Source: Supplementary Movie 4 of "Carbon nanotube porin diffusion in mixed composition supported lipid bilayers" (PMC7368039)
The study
The authors insert carbon nanotube porins (CNTPs), short pieces of 1.5 nm wide carbon nanotube that act as synthetic membrane pores, into bilayers of two lipids, DOPC and DMPC, mixed in different ratios. They use high-speed atomic force microscopy (HS-AFM) and simulations to ask how the porins behave and whether lipid composition matters. There are no cells.

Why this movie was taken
It is one of three example recordings at different lipid ratios, here 88:12 DOPC:DMPC, linked to a supplementary figure on the bilayers. The bilayer lies on mica under buffer at room temperature and is scanned in tapping mode. No fluorescent marker is used; the image comes from the scanning tip, and the paper identifies CNTPs as raised bumps on the bilayer surface. Single panel, 128 x 128 pixels, 2 frames per second (0.5 s per frame), 74 frames. No clock or scale bar is visible in the two frames checked; field size is given only in the supplementary figure (typical fields in the study were 200 or 300 nm wide). The meaning of the orange colour scale is not stated.

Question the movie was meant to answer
What do the CNTPs and the surrounding bilayer surface look like over time at this lipid ratio?

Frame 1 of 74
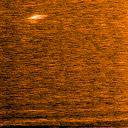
The system is a fluid lipid bilayer resting on mica, with short carbon nanotubes threaded through it as artificial pores. Each porin's hydrophobic wall sits among the lipid tails, and because such porins are usually longer than the bilayer is thick, an end projects above the headgroups, where the scanning tip meets it as a bump. In other work, supported membranes keep a thin water film over the mica, so lipids and porins can diffuse sideways, although contact with the mica can slow or pin a porin. DOPC, with its unsaturated, kinked tails, is fluid at room temperature; DMPC melts near 24 °C, so a pure DMPC membrane would be close to its gel transition. At 88:12, DMPC is probably dissolved in a single fluid phase. The recording asks whether porins move, cluster or favour particular lipid surroundings.

At the start, one strong protrusion stands clear of the membrane, probably a CNTP or a small cluster of them; one frame cannot separate these from adsorbed debris. Its stretch along the scan lines may reflect motion during scanning or tip lag, so it does not give the porin's shape. The surrounding bilayer shows no clear domain edge or hole, consistent with mixed lipids, though line noise could hide small height steps.

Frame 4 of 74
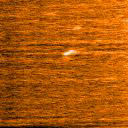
The strong protrusion, probably a CNTP, persists across the 1.5 s but does not stay put, and part of its travel is not its own. Its largest sideways step comes first: about 15% of the field along the scan lines in the first 0.5 s (roughly 30–45 nm for typical fields), leaving a faint tail that reaches back toward where it stood. A second, fainter bump that then comes into view moves along the slow-scan direction by about a tenth of the field per frame, and the bright one advances similarly over the last two intervals. Such shared displacement is most simply sample drift, though movement of the whole bilayer patch would look alike.

What remains is relative motion: over those two intervals the strong bump shifts sideways toward alignment with its neighbour, by about 8% and then under 4% of the field, roughly 22–33 nm in total. The shrinking steps fit a porin jostled by thermal motion in fluid lipid and slowed by drag from the mica, but tip pushing along the scan lines could contribute, and the tail favours it. Its outline changes from streak to compact spot, probably because it moves while being scanned, and not because the rigid tube reshapes. The two bumps stay separate, and the bilayer shows no clear domain.

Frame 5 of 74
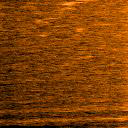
The strong protrusion is no longer recognisable after a single 0.5 s interval, so whatever stood there has moved, been lowered or been lost from the tip's view. A porin diffusing in fluid lipid could shift between scan lines and be missed or smeared. The tip could also have pushed it, or swept away loosely bound material. Its contrast, about twice that of the fainter bump or more, suggests something taller than that bump, such as a cluster or adsorbed material, so a single firmly inserted CNTP is less certain. Complete removal of an inserted porin is less likely, because its hydrophobic wall would have to leave the lipid tails for water. Weaker tip tracking could also hide a bump.

A faint bump lies close to the earlier weaker one. If it is the same object, the shared displacement slowed sharply, so the earlier drift was not steady. The strongest patch in this scan is a smear at the edge where the scan begins, nearly 40% of the field from the lost protrusion; it could be that object carried away or an unrelated one. Two weaker bumps lie between, but one frame cannot show whether any of them are porins. The membrane shows no hole or lasting scar where the strong protrusion stood.

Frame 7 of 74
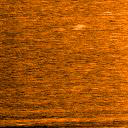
One protrusion now behaves like a porin held nearly in place. The faint bump noted half a second after the strong one vanished reappears at almost the same spot in both later scans, so it is a real object above the membrane and probably a CNTP. It shifts about 2% and then 4% of the field, the last step roughly 7–11 nm for typical fields, with residual drift included. Lipids in bilayers on mica diffuse at about 3 µm²/s [PMC5449062], enough to travel over two micrometres in 0.5 s. This object is tens of thousands of times slower or more, which suggests drag or pinning where its lower end meets the mica, though adsorbed material could also sit this still.

Its steadiness supports the view that the early shared drift has slowed. The other weak bumps did not persist, and a new faint one beside it needs another scan to confirm. The strong protrusion has not clearly returned, and the overall brightening is more likely a height-offset change than membrane thickening.

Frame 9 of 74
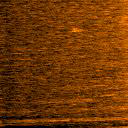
The surviving protrusion, probably a CNTP, stays confined, jittering in place instead of travelling. It is found in all three scans and shifts by only about 3–4% of the field per 0.5 s, roughly 5–11 nm for typical fields. It moves first sideways and slightly along the slow-scan axis, then back along that axis and past its start. This reversal suits a thermally jostled porin held near one spot, although residual drift and tip pushing could cause steps this small.

Treated as free diffusion, such steps give only about 10⁻⁵–10⁻⁴ µm²/s. Simulated nanotube clusters in a bilayer follow the Saffman–Delbrück law, in which mobility falls only weakly with size [PMC10880049], so a tube this thin should be slowed only modestly by fluid lipid. That makes pinning at the mica the likelier explanation. Firmly stuck debris remains possible.

The faint neighbour is not confirmed. The bilayer shows a small dark spot in one scan only, too brief to call a defect. The image darkens again, which favours a height-offset change over a change in membrane thickness.

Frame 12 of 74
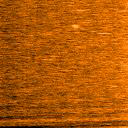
The protrusion, probably a CNTP, remains tethered to one small area, and its wandering does not build up with time. It first steps about 7% of the field along the slow-scan axis, roughly 14–21 nm for typical fields, then comes back by about 4%, then moves under 2%, mostly sideways. After 1.5 s it lies only about 3% from its start, less than its largest single step, which favours confinement over free diffusion, though three steps are few. The largest step falls in a scan crossed by strong bands, probably vibration or a feedback disturbance, so some of it may be instrumental.

If the object is confined, half-second steps reflect the size of its cage more than its drag, so the earlier diffusion estimate is only an apparent value, and faster motion inside the cage could be missed. A second bump appears beside it in one scan but is not clearly found again, so it cannot be called a porin. The bilayer still shows no lasting domain edge or hole.

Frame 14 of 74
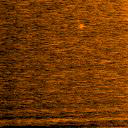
The likely CNTP still holds its place for one scan, then makes a mostly sideways hop, so its confinement is loose and not a rigid lock. It barely moves over the first 0.5 s, then shifts about 5% of the field along the scan lines, roughly 10–15 nm for typical fields. Compression blocks clip the bump, so the true hop may be smaller. It remains within the size of earlier steps, and one more scan is needed to tell a return from a move to a new resting spot. A porin rubbing against the mica could slip this way under thermal motion; tip pushing could do the same.

The protrusion looks broader at mid-interval and compact again afterwards, more simply explained by motion or noise during scanning than by porins clustering and separating. Thin one-line streaks elsewhere in the bilayer lie at different places in successive scans. They could be mobile porins caught for milliseconds, but tip noise is equally likely. The surrounding membrane shows no lasting domain or hole.

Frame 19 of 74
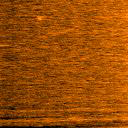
The likely CNTP leaves its resting area and moves in bursts, so it is held only temporarily. It first shifts about 13–14% of the field along the scan lines, pauses roughly in that column, then jumps about 21%. If this is one object throughout, it travels about a third of the field within 1.5 s, or 65–100 nm for typical fields, and then settles within about 2% for the last three scans. The long confinement noted earlier was therefore a temporary stop, not permanent pinning.

Alternating stops and hops fit a porin that catches on the mica, breaks free and catches again. During the first move it is drawn out across about a dozen scan lines, or nearly 50 ms, as if carried along while the scan advanced, so tip pushing is plausible. A whole-sample shift also remains possible without a fixed landmark, and the larger jump could be one porin disappearing and another being found. A second bump lasts only one scan. The bilayer shows no lasting hole or domain along the path.

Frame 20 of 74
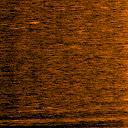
The likely CNTP is still near its new resting place but is no longer steady there. After holding within about 2% of the field, the bump now appears about 6% away, having moved along both scan axes. That is roughly 12–17 nm for typical fields, similar to its earlier steps within a confined area and much smaller than its recent jump, so loose holding at the mica still explains it. One scan cannot tell a jitter from the start of another release.

The protrusion has also thinned from a compact spot to a streak only about two scan lines deep, meaning the tip met it for less than about 10 ms. A rigid tube cannot flatten like this, so the porin probably moved or was nudged between lines, although poor tip tracking could also cut the bump short. Dark patches beside it are compression artefacts, not membrane pits, and the bilayer shows no convincing new domain or hole.

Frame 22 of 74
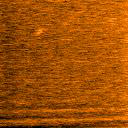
The likely CNTP steps once, then slows, so the previous streak did not begin another long release like the earlier burst. It first shifts about 6% of the field, almost entirely along the slow-scan axis (roughly 13–19 nm for typical fields), then 3–4% (about 7–11 nm), mostly sideways. This matches earlier small hops and fits a porin held loosely at the mica, slipping and catching again. One short step cannot prove it has caught, and without a second landmark, sample drift could contribute.

The protrusion regains a compact outline about six scan lines deep in both new scans. Its end therefore still stands above the headgroups, and the thin streak was a brief loss of contact or motion during scanning, not lasting withdrawal into the bilayer. Its weaker contrast in the last scan coincides with overall brightening, so it need not mean lowering. The surrounding bilayer shows no new domain or hole; the bands ending each scan are probably instrumental.

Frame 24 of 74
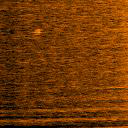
The likely CNTP has settled again, so the slowing noted earlier was the start of a stop. It moves only about 2% of the field in each 0.5 s, first mostly sideways, then slightly along the slow-scan axis, and ends about 2% from where it began. That is roughly 3–6 nm for typical fields, only two or three pixels, so true motion and localisation error cannot be separated. The porin has probably caught on the mica again, although a particle stuck to the surface would look the same.

Its visibility changes more than its position: the bump is faint and thin at mid-interval, then compact and strong. The faint scan is darker than the one before, so overall brightening alone does not explain the earlier loss of contrast. Variable tip tracking is the simplest cause, though the tube might also tilt or bob in the fluid lipid. Its return argues against withdrawal or loss. The bilayer shows no lasting hole or domain.

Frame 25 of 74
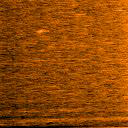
The likely CNTP stays at its resting place, which extends the stop to a third half-second interval. Its strongest part shifts only about 2–3% of the field, almost entirely along the scan lines (roughly 4–9 nm for typical fields). This fits a tube end swaying or slipping slightly while its lower part catches on the mica, but adsorbed material could do the same.

The bump, compact half a second earlier, is now drawn out sideways and about four scan lines deep, so the tip crosses it for only about 15 ms. Its lines are not stacked squarely, as if the porin moved or was nudged between tip passes. Tip lag could also stretch it, and its far end stops at a compression-block edge, so the true shift may be smaller. A second porin joining it is not needed to explain the tail.

The bilayer shows no convincing hole or domain, and its general brightening probably reflects a height-offset change.

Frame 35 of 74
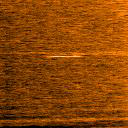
The likely CNTP first roams around its resting area, then breaks out of it, so the recent stop was brief. Over 4 s its bump moves in reversing steps of about 3–10% of the field per scan (roughly 6–30 nm for typical fields), including a jump along the slow-scan axis and a return. It ends this phase only about 6% from its start, which suits loose confinement in a patch about an eighth of the field wide, though sample drift could add to the swings. In the next half-second it leaves that patch, hopping about 17% of the field, mostly along the slow-scan axis (roughly 34–52 nm), and it is compact when it arrives.

In the last scan the compact bump is gone. A strong streak one scan line deep and a quarter of the field long begins beside the place the bump had just reached, at the same level on the slow-scan axis, and runs along the scan line. At 50–75 nm it far exceeds the roughly 10 nm length typical of CNTPs, so it is not a porin's outline. A porin swept along by the tip within a single pass of about 4 ms would leave such a mark; a fast hop along the line or a brief tracking fault could too. The bilayer shows no clear hole.

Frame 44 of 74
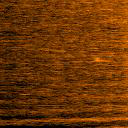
The likely CNTP is picked up again in the very next scan, at the far end of the earlier streak and at nearly the same level on the slow-scan axis. A bump that stood at one end before the streak and stands at the other after it is best read as one porin carried about a quarter of the field in a single tip pass, although an exchange of two porins is not excluded.

It then shifts about 5% of the field, holds within about 1–2% for 0.5 s, and shifts about 9% in the next. It travels 7–9% per second, mainly along the scan lines, and slows to roughly 2–3% per scan, turning slightly back. It ends about 17% of the field from where it held (roughly 35–52 nm for typical fields). This fits release from the mica and renewed catching, but the onward travel also suits tip pushing or sample drift.

A faint neighbour appears in single scans, once close to the final position, so a switch between two porins remains possible. Partway along, the bump smears to about 15% of the field, beyond a porin's length, again pointing to motion or tip dragging. The bilayer shows no hole or domain along the path.

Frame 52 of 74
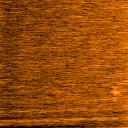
The likely CNTP makes another hop, pauses, and is then carried away again, the stop-and-go pattern expected if it repeatedly catches on the mica and slips free. It first shifts about 11% of the field along the slow-scan axis in 0.5 s, so the slowing in the last note was only a brief stop. It then stays within about 2–3% for 1.5 s before moving about 4%, 12%, 6–7% and 6% in successive half-seconds. In 4 s it travels just over a quarter of the field, roughly 55–85 nm for typical fields.

The pause argues against steady sample drift. The last four moves all advance along the slow-scan axis, so intermittent drift or tip pushing remains possible, but the porin doubles back along the scan lines after its largest step, which a steady push or drift would not do. No second bump persists as a landmark. As the run begins, the bump slants across scan lines, as if moving during the scan, though two adjacent porins could look alike. It is compact again later. The bilayer shows no lasting hole or domain along the path.

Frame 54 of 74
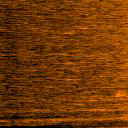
The likely CNTP slows after its run but has not clearly stopped, as if it were catching on the mica again while still slipping. After moving 5–6% of the field in the preceding half-second, it shifts about 2–3%, mostly along the slow-scan axis, then about 3%, almost entirely along the scan lines. Each step is roughly 5–10 nm for typical fields, within the range of its earlier loosely held jitter. The change of axis between steps argues against one steady drift or push, although localisation error and compression-block edges could account for much of it.

At mid-interval the bump breaks into a few separate scan lines, then becomes a compact patch again. Brief motion or intermittent tip contact explains this more simply than a porin leaving and reinserting. The object now lies about 5% of the field from the scan boundary, so a further hop could carry it out of view without its leaving the membrane. The bilayer shows no convincing hole or domain; the blocky stripes are compression artefacts.

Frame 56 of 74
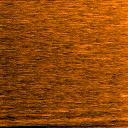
The likely CNTP stays within the same small area but edges toward the scan boundary, so its slowing has continued without becoming a clear stop. At mid-interval its bump is within about 2% of the field of its previous position, though a compression-block edge clips it and makes the centre uncertain. It then appears roughly 5% farther along the scan lines and 2% along the slow-scan axis. The net shift over 1 s is about 3–4% (roughly 6–11 nm for typical fields), comparable with its earlier jitter. Loose catching at the mica still explains this, but tip pushing or drift remains possible.

The protrusion is broad at mid-interval, then shrinks to a faint patch about three scan lines deep. It now lies only 2–3% from the boundary, so part of it may be outside the field; poor tip contact or the brighter background could also weaken it. Sinking or loss of the porin need not be invoked. The bilayer shows no convincing hole or domain.

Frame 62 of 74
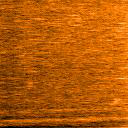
The likely CNTP turns back from the scan boundary and is held again in a small patch. It retreats about 7% of the field in the first 0.5 s and about 4% in the next, mainly along the scan lines (roughly 20–30 nm in total for typical fields). It then moves only about 1–3% per scan, partly back the way it came. This reversal argues against a continuing one-way drift or tip push, and fits a porin that slips, catches on the mica and jitters there. A slow creep of about 4% along the slow-scan axis over the whole 3 s could still be sample drift.

The bump's recovered contrast supports the view that its earlier faintness did not mean sinking or loss. It smears across several scan lines as the retreat ends, becomes compact, then fades as the whole image brightens, so tip contact and offset probably vary more than protrusion height. A faint patch far across the membrane appears in the last scan only and cannot be called a second porin. The bilayer shows no convincing hole or domain.

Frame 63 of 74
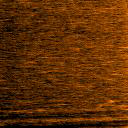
The likely CNTP is probably still held in the same small patch, having slipped a little farther from the scan boundary. Its strongest part lies about 3–4% of the field from its position 0.5 s earlier, almost entirely along the scan lines (roughly 7–12 nm for typical fields). That is within its earlier jitter and fits a porin swaying or slipping while its lower end rubs on the mica.

The bump stands out more sharply but is only about two or three scan lines deep, with a streak trailing toward the middle of the field. Instrumental bands now reach this part of the scan, so its centre is uncertain and the streak need not be a dragged porin.

The faint patch far across the membrane is gone, so it is not confirmed as a second porin. A small bright patch nearer the centre, cut square by compression, is equally unproven. The bilayer darkens overall, more likely a height-offset change than thinning, and shows no convincing hole or domain.

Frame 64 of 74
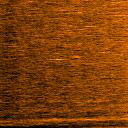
The likely CNTP can no longer be placed after this half-second, but nothing shows it has left the membrane. Where the sharp bump stood near the scan boundary, no protrusion rises above the noise; a faint streak at almost the same level along the slow-scan axis, reaching toward the middle of the field, is no stronger than the instrumental bands nearby. Earlier scans of the bump were all clearly above noise, so the porin has probably moved on within the 0.5 s, slipped out of the field or lost touch with the tip.

Near the centre, a bright patch lies about 6% of the field along the slow-scan axis from the unproven one seen 0.5 s earlier, but neither stands out from the noise and a compression block cuts both, so they give no real support for a second mobile porin. The one-line streak beside it spans about 25–35 nm, longer than a typical CNTP, so it suggests brief dragging, a fast object crossed once, or tip noise instead of a tube's outline.

The bilayer brightens again without a clear domain or hole, so this is probably another offset change.

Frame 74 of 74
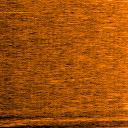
The likely CNTP is not recovered in the last 5 s, so its stop-and-go track ends without showing where it went. No protrusion keeps a position or a believable path from scan to scan, either near the boundary where it was last held or elsewhere. It could have slipped just past that boundary. It could also have come free of the mica: a porin diffusing at typical lipid rates would cross a 200–300 nm field in tens of milliseconds or less, within a few scan lines, and be lost without leaving the membrane. Poor tip contact or detachment of adsorbed material remain possible.

The patch near the centre does not persist, so it was not a held porin. Short streaks appear at scattered places in single scans, as fast porins or tip noise would.

The bilayer closes the recording with no convincing hole or domain, consistent with DOPC and DMPC staying mixed, though noise this strong could hide small height steps.

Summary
Carbon nanotube porins are rigid tubes whose hydrophobic walls sit among lipid tails. Here they sit in a DOPC-rich bilayer that should be fluid, and a protruding end meets the scanning tip. A strong protrusion, with at least about twice the contrast of later ones, shifts during the first 1.5 s and is unrecognisable at 2 s. A weaker one, probably a CNTP, can then be found in nearly every scan until 31 s. It jitters within a small area until about 6.5 s, travels about a third of the field by 8 s, and stays loosely held until about 12 s. It roams with reversing steps, hops 17% of the field at 16.5 s, and at 17 s a one-line streak runs a quarter of the field from that spot to where a bump stands at 17.5 s. The bump then hops, pauses and runs close to the scan boundary by 27.5 s, turns back, and is held near 30.5 s. From 31.5 s it cannot be placed. Stop-and-go motion fits a porin that catches on the mica and slips free, though tip pushing, sample drift and a change of object remain possible. The bilayer shows no convincing domain or hole.

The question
The movie answers this partly. At 88:12, likely CNTPs appear as sparse bumps, usually one at a time, that alternate between confinement and larger moves; the study's 85:15 and 70:30 recordings show seven or eight at once. Frames 5–14 show the first confined period, frames 14–19 release and a new stop, frames 20–25 loose holding, frames 26–36 roaming, a breakout and the streak, and frames 36–63 renewed hops, an approach to the boundary and a return. Frames 64–74 show tracking lost. No lasting cluster appears. The surrounding bilayer looks continuous, consistent with mixed lipids, but noise could hide small height steps. Bump identity is not proven, and one lipid ratio with one main track cannot show whether composition matters.

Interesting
First, the stops and hops could mean that the mica, more than lipid viscosity, controls porin motion. The pattern itself is fairly secure: half-second steps have a median of about 3–4% of the field but reach 21%, far more uneven than one free-diffusion rate would give. Its cause is less so. Single lipid analogues in DOPC on mica also switch between fast and slow states, which was ascribed to interactions with the surrounding bilayer [PMC4021860]. Drift common to all bumps in two of the study's other recordings is under 1% of the field per scan, so ordinary drift would not explain the hops. Repeating the scans on a polymer-cushioned bilayer and with a fixed landmark would separate mica, lipid and drift.

Second, the tip may move the porin. The streak at 17 s joins the bump's positions before and after it within one scan line, and smears at about 7 and 20 s also accompany moves. Confidence is moderate for the streak and low for the rest; in other work the HS-AFM tip can break even strong molecular bonds [PMC7496922]. Varying tip force and swapping the fast-scan axis would test this.

Third, the loss after 31.5 s could be a free state too fast for 0.5 s scans, so that trackable bumps are biased toward held porins. Confidence is low, since exit from the field, detachment or poor tip contact also fit. Rapid line scans at one position, or single-molecule fluorescence of labelled porins, could test this.

